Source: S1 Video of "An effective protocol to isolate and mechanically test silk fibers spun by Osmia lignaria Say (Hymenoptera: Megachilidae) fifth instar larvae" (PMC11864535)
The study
The authors rear blue orchard bees, excised from nests with their provision and original straw insert, in 3-D printed well plates. They collect silk by hand from late fifth-instar larvae that have started to spin, mount fiber sections on C-shaped cards, measure diameter and do tensile tests.

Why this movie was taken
It demonstrates the fiber isolation step. A larva in its well is viewed from above under a dissection microscope with an external light; the protocol starts at 20X total magnification. There is no stain or fluorescent marker; colours are natural. The protocol uses dissection scissors to cut access flaps in the silk mesh and forceps to handle silk. The movie opens with a title card and carries overlaid text instructions. The image is a single round field, with a dark surround and some of the laboratory visible outside it. No clock or scale bar is seen in the frames supplied; the interval is not stated and many frames are repeats.

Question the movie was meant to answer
How is silk taken from a spinning larva by hand, and how do the larva and the silk behave during handling?

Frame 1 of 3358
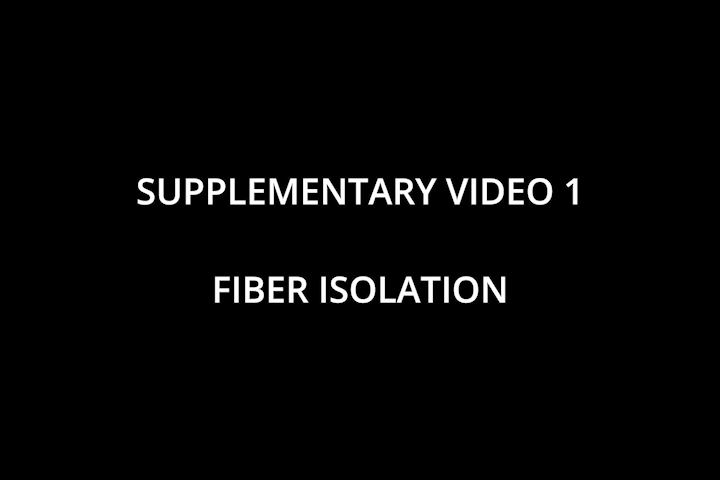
The system is a late fifth-instar blue orchard bee larva and the silk it spins around itself in an artificial nest cell. By this stage the larva has typically eaten most or all of its pollen and nectar provision and is turning from feeding to cocoon building. In bee larvae generally, paired labial glands store concentrated silk protein and release it through a spinneret on the lower mouthparts. The larva sticks the silk to a surface and swings its head away, and this pulling, probably with water loss, turns liquid protein into solid fiber. In the bees studied, the main silk proteins are alpha-helical and pack as coiled coils, unlike the beta-sheet-rich fibroin of silkworms. Repeated attachments build a scaffold mesh, which later layers thicken into a cocoon that protects the bee through its metamorphosis and winter.

The experiment opens this mesh and takes fiber by hand, testing whether silk can be recovered intact for measuring diameter and tensile behaviour. It also shows whether the larva keeps spinning, recoils or stops when disturbed.

The frame is only the title card, "Fiber isolation", so neither larva nor silk is visible and their state, including whether spinning is under way, cannot yet be judged.

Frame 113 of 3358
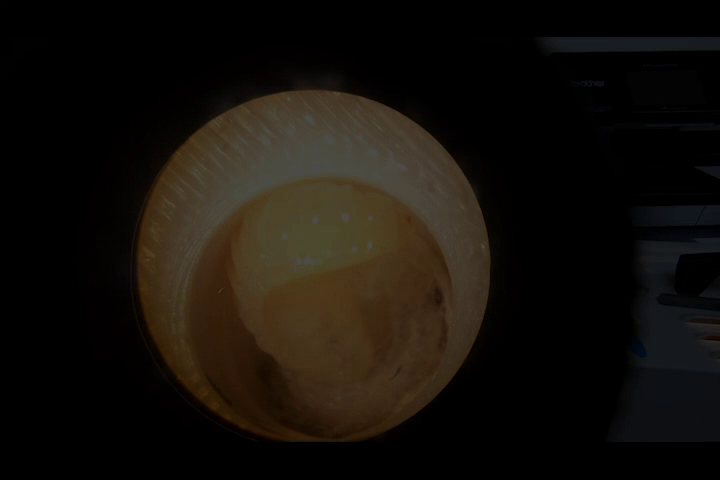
The larva now comes into view, apparently filling much of its well as a plump, pale, glossy body. That bulk fits a fifth instar that has turned most of its provision into fat body, the reserve that in *Osmia* generally supports metamorphosis and wintering. Its smooth sheen suggests moist, tightly stretched cuticle, although a leftover lump of wet pollen and nectar could look similar, and the boundary between larva and provision is unclear in this dim fade-in.

The well wall and straw insert give a spinning larva surfaces for anchoring silk. A thin bright streak beside the body may be a fiber, but no continuous mesh can be made out; early scaffold silk is sparse and nearly transparent. Dark patches at the margin may be frass, which *Osmia* larvae release before and during spinning, or simply shadow.

With only one view of the animal, head movement and active spinning cannot yet be judged, and handling has not visibly begun.

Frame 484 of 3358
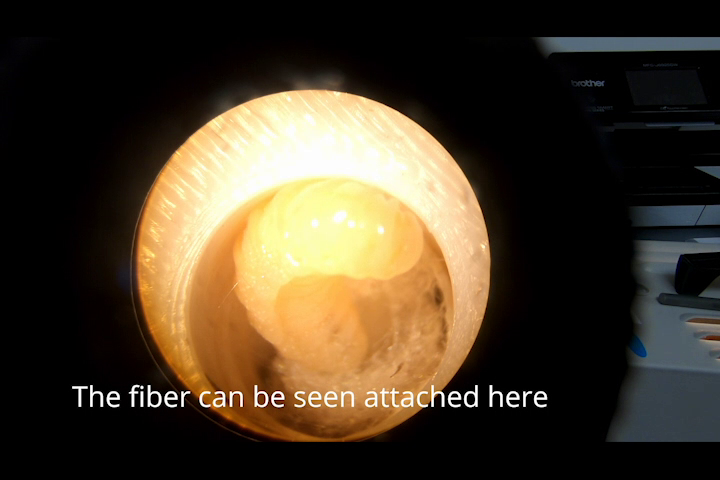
The larva is searching for anchor points on its own, as no tool has entered the well. Its front end sweeps toward one side, bends down across its body, lifts toward the viewer, stretches to the well wall, then curls back toward the side, while the rear stays nearly in place. The glossy mass is therefore the larva's segmented front end, which resolves the earlier doubt about leftover provision; the duller part is probably its own curled, shaded rear.

A legless larva does this with a hydrostatic skeleton: body-wall muscles squeeze the hemolymph to extend the front, and one-sided contraction bends it. The darker tip is probably the mouthparts, near the spinneret. As the tip comes down, its shadow on the wall closes up to it, so it reaches or nearly reaches the surface, which fits the touch-and-pull cycle that draws silk. The authors' caption reports an attached fiber, but it appears while the head is still raised, and fine looped strands already stand on the wall before the head arrives. Those are earlier silk; drawing from the spinneret cannot be confirmed.

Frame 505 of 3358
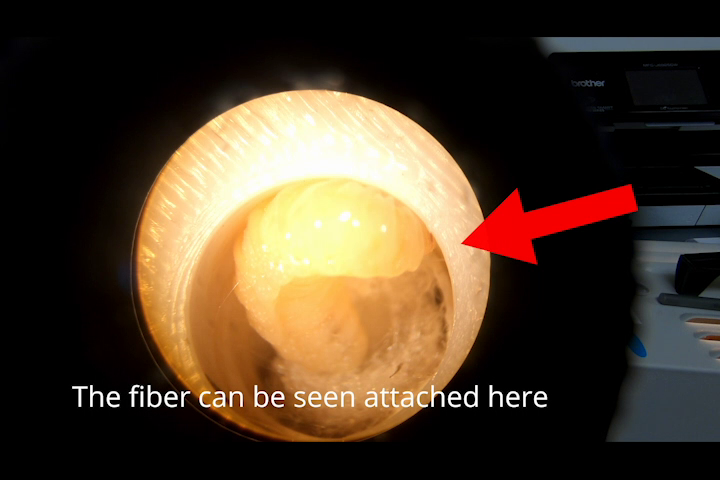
The larva returns its head to the well wall and holds it there, as expected if it is fixing silk to an anchor point. Its rounded front end first unfolds, bringing the darker mouthpart tip into view, then reaches the wall quickly and stays close to it for longer than the reach took. The rear remains nearly still, probably braced against the well while body-wall muscles push hemolymph forward.

In silk-spinning larvae generally, a brief press lets still-wet silk stick before the head pulls away and draws the next length. The pause here fits that attachment step and strengthens the earlier touch-and-pull reading, as does the authors' arrow, which marks the wall just beside the head as the place where fiber is attached. The strand itself is not resolved, and the pull away has not followed yet, so the larva could also be only probing the surface with its mouthparts.

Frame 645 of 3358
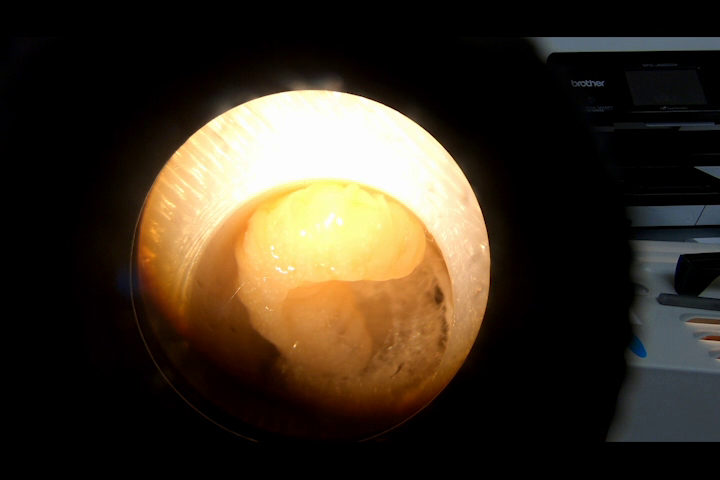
The larva now makes the move away from the wall that the last note was waiting for, which favours silk laying over simple probing. Its head first stays at the marked attachment site with the darker mouthparts facing the wall. It then swings down along the wall toward the dark patches, draws inward, and returns to near its starting point. By the end the front end is again rounded and slightly back from the wall, with the mouthparts hidden.

One-sided contraction of the body-wall muscles probably bends the pressurized front end, while the rear stays almost still as a brace. If silk was stuck at the first site, this arc would pull it from the spinneret and lay it as a span between anchors. Faint lines stand at the wall as the head leaves, but at least some match the strands seen there before this contact, and none can be traced to the mouthparts, so a new span is not shown. No tool has entered, so the sweep is spontaneous.

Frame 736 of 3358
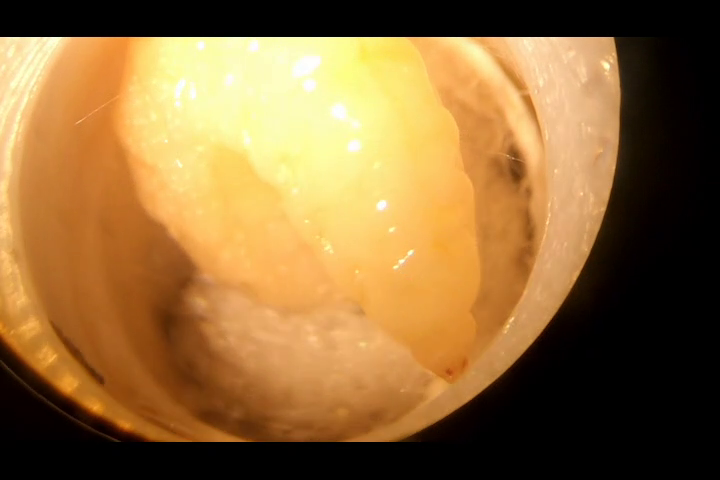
The larva leaves one wall contact and makes a long reach to a new part of the wall, the step expected if it is building a scaffold from scattered anchor points. The closer view opens with its mouthparts at the wall beside the dark patches. The front end then shortens and rounds up with the mouthparts facing the viewer, bends inward over its own rear, quickly lengthens into a taper, and advances more slowly until the tip meets the wall further along. Circular body-wall muscles probably squeeze the hemolymph forward to thin and extend the segments, whose lobed outline now shows, while the curled rear braces.

The mouthparts resolve as paired reddish-brown marks, probably hardened mandible tips, with the spinneret expected just below on the labium. Fine strands cross the dark patch beside the contact it left in a loose, hazy network, making an existing silk mesh more likely than the earlier faint lines allowed. No fiber can be followed all the way to the mouth, so either contact could be attachment or probing.

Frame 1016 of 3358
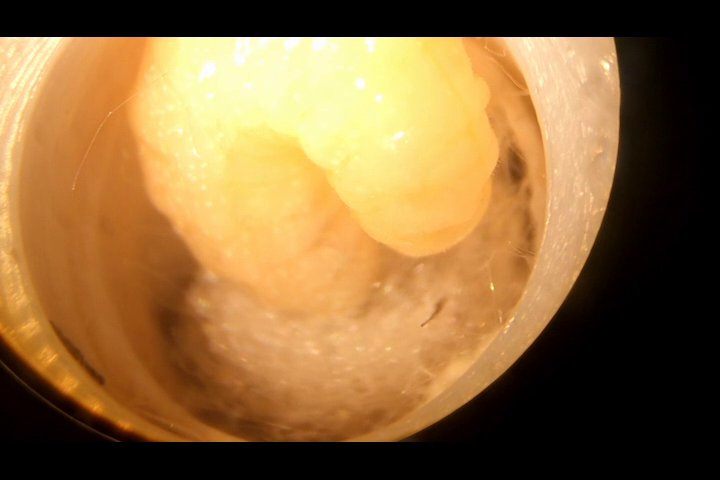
The larva is running repeated reach-and-retract cycles, linking separate parts of the well as a scaffold builder would. From the wall contact, its front end shortens with the mouthparts facing the viewer, extends across the middle, lifts, then stretches to the far side of the floor. It next returns to the wall a little way along from the earlier contact, and finally curls in with its mouthparts hidden. Alternating contraction of circular and longitudinal body-wall muscles probably drives these changes against the hemolymph, while the curled rear stays braced.

Several fine strands now converge on the wall beside the dark patches. One of them reaches out over the floor as the head lifts and stretches away, and its glints swing round with the head and in several postures lie between that wall point and the mouthparts. This is what a fiber still being drawn from the last anchor would do, and it is the best sign so far of live spinning, although the last stretch to the spinneret is not resolved and an older strand moved by the body remains possible. Other strands keep their place and are probably earlier silk. No tool has entered.

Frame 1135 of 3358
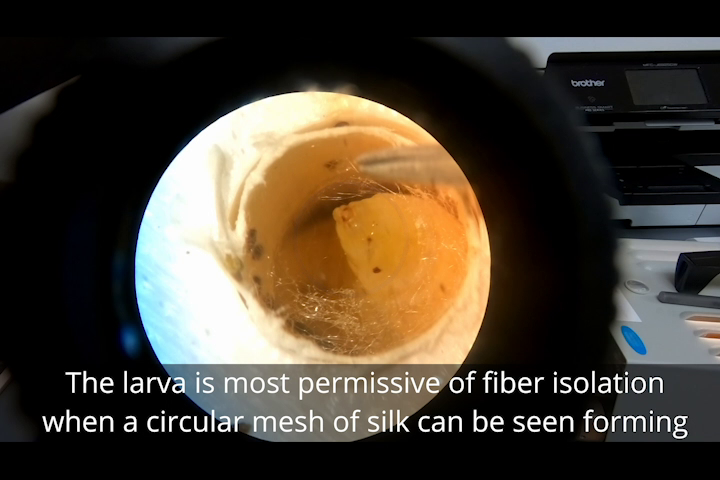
The silk building has reached a more advanced stage in this new, wider shot of a different well, and so probably of another larva: many strands now form a mesh around the well, where the earlier close-ups resolved only scattered ones. Strands crowd on opposite sides of the wall, and fine ones appear to cross in front of the larva. This is the pattern expected when repeated wall attachments accumulate into a ring. A row of dark pellets on the wall is probably frass, which *Osmia* is generally said to work into its outer cocoon; two dark marks on the larva's underside travel with its skin, so they are stuck to it or part of it.

The authors' caption says a larva tolerates fiber isolation best once this circular mesh is forming. Probably its glands are full and its spinning drive is strong enough to survive disturbance, while the mesh keeps tools off the body.

Closed forceps sweep round the ring, from the far wall across to the near mesh and back, and the larva does not recoil; its rounded front end instead stretches its mouthparts toward the far wall. The picture is then held still for the caption, so later stillness says nothing about its tolerance.

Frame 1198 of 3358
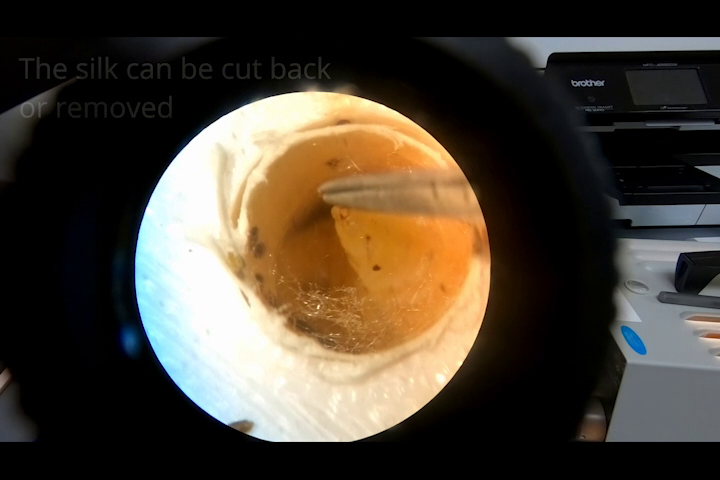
The larva again shows no recoil as the forceps move across its front end, in line with its calm during their first sweep. For most of the interval the picture is held still, so its posture then says nothing. When motion resumes, the forceps reach further across the well, over the wall silk, with their tips just beyond the larva's reddish-marked corner, probably its mouthparts. That corner and the body outline stay in place. The moment is brief, so the larva may be calm, pausing its spinning, or simply not yet touched.

The mesh on the opposite wall keeps its tangled arrangement, so the forceps are not visibly pulling on it; strands anchored to separate wall points probably carry load only locally. The silk under the forceps is hidden or gathered, so its release cannot be judged. The incoming caption says silk can be cut back or removed, presumably to open access to the spinneret and freshly drawn fiber.

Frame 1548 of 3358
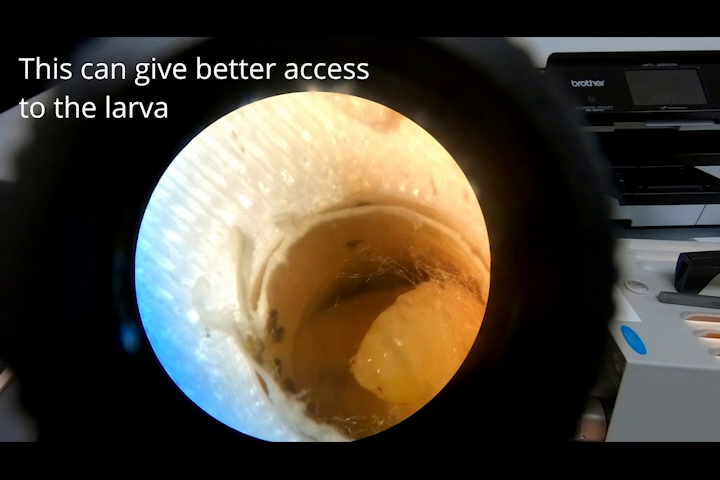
The larva keeps moving its head, and even brings it to the tool, while part of its mesh is torn out, so handling at this stage does not shut down its searching behaviour. The tool tips open over the silk on the near wall while the mouthparts face up. The larva then bends its head down toward that silk and stretches out until its mouthparts lie beside the tips as they close on the mesh, the opposite of avoidance. It draws back and points across the well only as the closed tips pull away.

The silk gives way as a connected network: strands from the wall stretch and converge on the tool, then spring back as loose, curling threads, and afterwards only thin remnants line that side. The mesh on the opposite wall survives, which supports local load-bearing by separately anchored strands. The row of probable frass also stays on the wall, so that sheet of mesh was not what held it there.

With the tool gone, the larva puts its mouthparts into the surviving far mesh, draws in its front end, then bends it toward the cleared side, beyond the shift caused by moving the plate. It may be seeking new anchor points, but no repair or fresh fiber is visible.

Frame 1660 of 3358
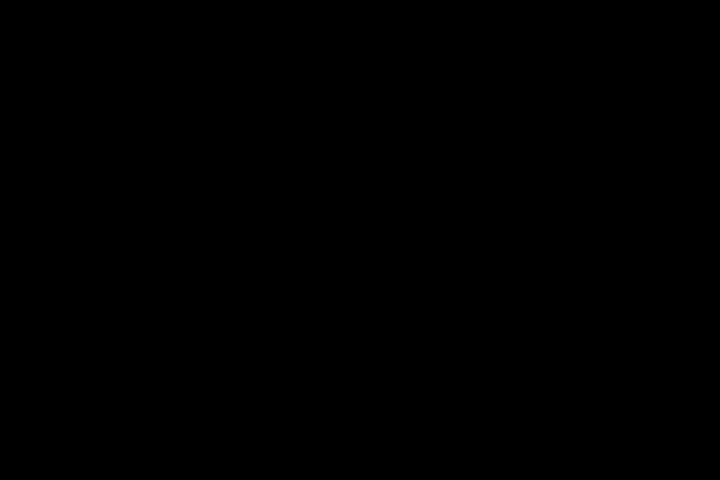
Neither the larva nor its silk can be followed here, because the view gives way to a title card, "Attaching the fiber to the tweezers", and then to black. Whether the larva resumed spinning or began repairing the cleared side stays unknown, and the next scene may show another time or animal.

The title does set the next biological test: whether tweezers can stand in for the well wall as an anchor. A spinning larva probably accepts many solid surfaces, so it might press wet silk onto the metal itself and draw fiber as it swings its head away. Alternatively, the tweezers may simply catch a strand already spun. A strand running from the mouthparts to the tips and lengthening as they separate would support fresh drawing, which no frame has yet shown.

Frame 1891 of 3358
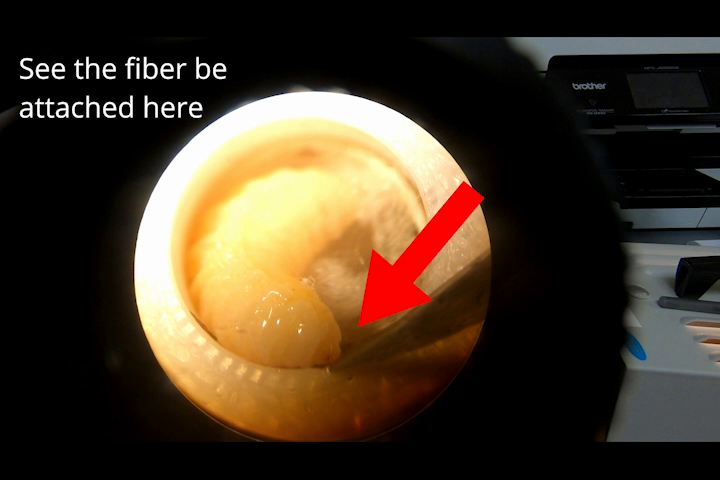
The larva brings its mouthparts to the tweezers instead of withdrawing, so it is treating the metal, at minimum, as a tolerable surface. From a start with its head low at the near wall, it lifts its reddish mandible tips to the tool and meets or nearly meets the point. It then bends down toward the near well wall, the tips follow, and mouthparts and metal come together again there. After that the head shifts only slightly toward the tool. The final stretch is held still for the caption, so its stillness is not evidence of a long press.

The authors mark this spot as where the fiber is attached. Probably the larva presses wet silk from the labial spinneret onto the metal as it would onto a wall, its usual anchoring act redirected to a substitute; newly spinning bumblebee larvae gave drawable silk in the same way when the spinneret was bumped against a reel (PMC4964541). No strand is resolved, so probing remains possible; pulling apart would test this.

The well matches the one in which a larva searched undisturbed, down to the dark patches on its wall, so this is probably the same, lightly spun animal rather than the larva whose mesh was torn.

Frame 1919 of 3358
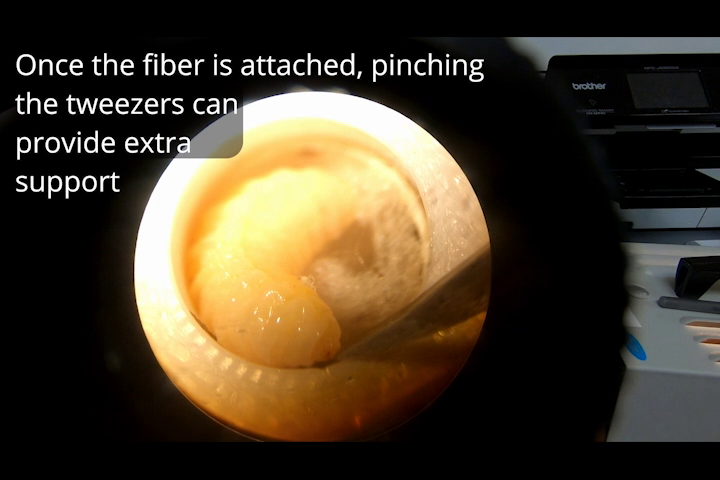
The larva holds its mouthparts at the tweezers and shows no recoil, so the possible attachment is still in place but untested. Most of the interval is a held picture behind the new caption. When motion resumes, the tool shifts slightly and its tips stay beside the reddish mandible tips, while the head and braced body barely move. That shift could be the start of a pinch, but closure of the tips is not clear.

The caption says pinching gives an attached fiber extra support. Silk pressed onto smooth metal probably holds at first only by a small patch of still-wet protein, a weaker grip than on a rough straw wall or within a mesh. Clamping would add friction, so that when the head and tool part, tension would draw new silk from the spinneret instead of peeling the joint loose. No strand is resolved, and the pull that would show fresh drawing has not begun.

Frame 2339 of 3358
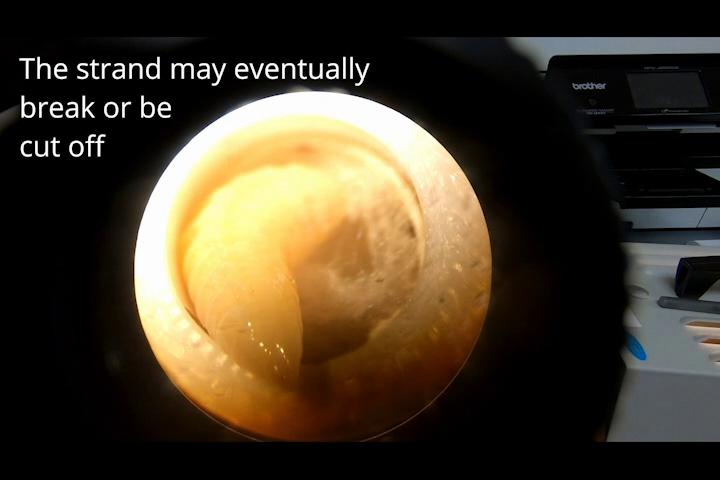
The larva gives up silk to the tweezers and keeps its head moving as they pull away. It first stretches over the near rim beside the tool, then lifts its reddish mandible tips as the tips part, and fine threads glint between its front end and the metal. It brings its mouthparts up to the open tips, which close just in front of them. As the closed tips move off, they carry threads and loops of silk, and for a moment a strand runs from them back toward the mouthparts, which are by then bending down to the near wall. This supports attachment or capture at the mouth, although the strand is soon lost from view and steady drawing is not shown.

The tool passes over the far wall and out of focus. With it gone, the larva turns its mouthparts to the viewer, stretches its tapered head across the well, then bends it back along the near wall.

The caption calls for a steady pull. Tension would draw liquid protein through the spinneret and align it as it solidifies. In hand-drawn bumblebee silk the fiber drawn more slowly was the thicker one (PMC4964541), so constant speed probably gives more uniform samples. The head's later free swings suggest that silk pays out under little tension, or that the strand has already broken.

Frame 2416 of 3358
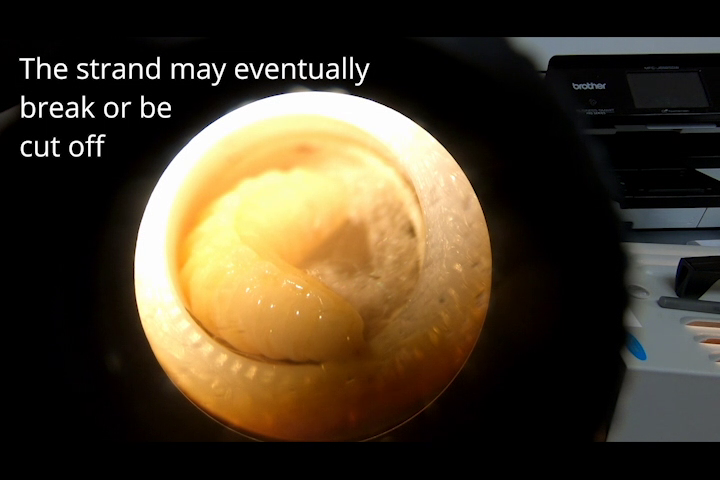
The larva keeps sweeping its head freely with no tool in the well, so the preceding pull has left no visible lasting inhibition of its search for anchor points. Its front end lifts from the near wall, swings inward, turns the reddish mandible tips into view, then lengthens into a taper along the wall. A gap opens behind its lobed segments; the reach slows, then the head shortens and settles back, nearly closing the gap. Body-wall muscles probably bend and extend it against the hemolymph while the curled rear braces.

The caption says the strand may break or be cut. A break would probably end only that draw: with silk still in its labial glands, the larva could press down fresh protein and start again. These swings fit such a restart, but also ordinary probing. A small pale tuft in the crook of the body may be slack silk or debris. No strand, break or new attachment is resolved.

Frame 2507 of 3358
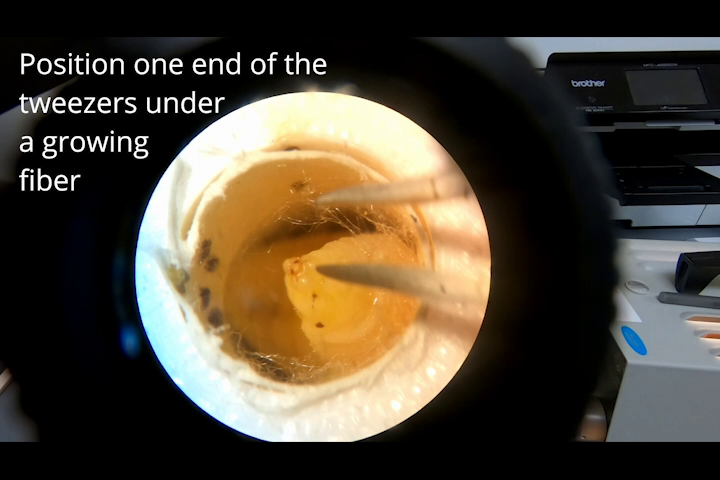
The spinning larva now serves a second way of taking silk: catching a fiber while the larva itself draws it, rather than giving it metal to anchor to. A title card cuts off the previous sequence, so whether that larva restarted its draw stays unknown. The new view returns to the meshed well with the torn straw lip and the row of probable frass, and the same two dark marks on the larva's underside show it is the animal whose near mesh was pulled out. It is probably later, since only a rim of tangled strands lines the near wall; if so, losing that mesh did not end its readiness to spin.

The larva holds its tapered head toward the well's center, mouthparts exposed rather than tucked. Open tweezers straddle the space between head and mesh, one tip beside the reddish mandible marks and the other near the far-wall silk. A growing fiber should run from the labial spinneret to a wall anchor, so a tip beneath it could catch the span. The larva's own head swing would then set drawing speed, probably keeping the fiber closer to natural silk than a hand pull.

No strand is traceable to the mouth yet, and with a single view, recoil or active drawing cannot be judged.

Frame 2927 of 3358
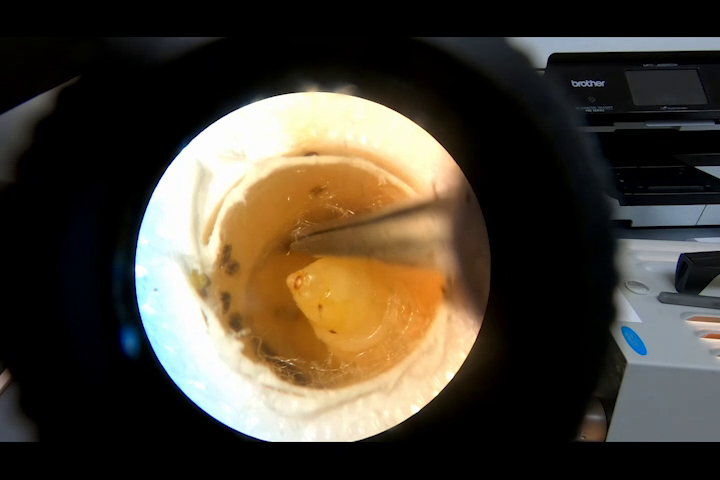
The larva is caught in the act of spinning: as its head starts back from the frass-marked wall, a single strand shows between its mouthparts and the upper tweezer tip, running on past the tip toward the far wall. This is the growing fiber, stretched from wall anchor to labial spinneret, with the tip slipped beneath it. It stays in view while the head withdraws, first straight, then slightly bowed, so the larva's own stroke is keeping it taut and then letting it slacken. As the mouthparts pull further away, the strand hangs from the upper tip past the lower one, and the tips close on it.

The closing does not shut the behaviour down. The head finishes its withdrawal, extends again, presses its mouthparts to the strand-lined near wall, shortens, and points across the well, while the tips open and close about four times in all. After the second closure pulls off toward the far wall, a thin thread still runs up from the mouthparts toward a loose tuft near the far mesh, so that catch probably slipped and left its silk behind. Before the last closure, strands again run from the far mesh past the upper tip toward the mouthparts. Repeated tries make sense, because each head swing moves the taut span that has to be caught.

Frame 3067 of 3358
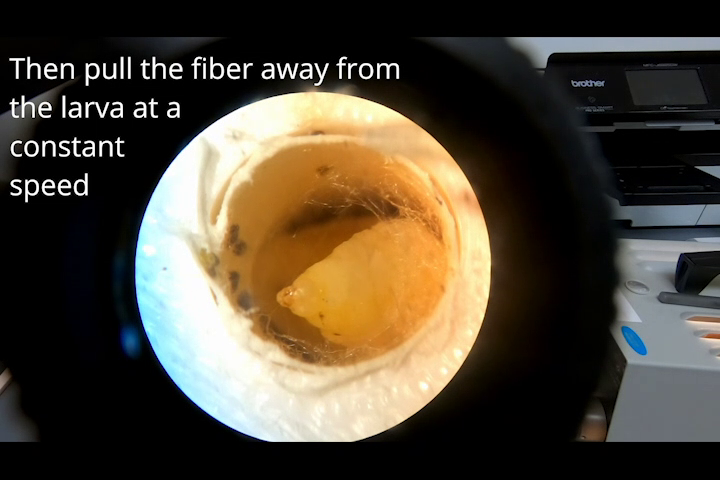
The larva shortens and then extends again while the closed tweezers pull away, so its head cycle continues through what the authors call a constant-speed draw. Its head first retracts and bends away from the tool until the reddish mandible tips face the viewer, and fine threads briefly show between the closed tips and the withdrawing head. As the tips rise past the far wall and blur out of focus, the front end lengthens into a taper toward the frass-marked wall. Longitudinal muscles probably shorten it, then circular muscles squeeze hemolymph forward. The retraction could be mild avoidance, but the later reach argues against lasting inhibition.

A very faint line rises from the head toward the departing tool as the reach begins, which is what a fiber pinched a moment ago should look like as it leaves the plane of focus. It is too weak to prove continuous drawing. If the strand is held, tool and head are now parting, so the larva's own movements add to the hand pull and make the true drawing speed uneven. A fan of strands stays near the far wall after the tool leaves, so some of the fibers near the tips earlier were anchored mesh, distinct from the one the larva was spinning.

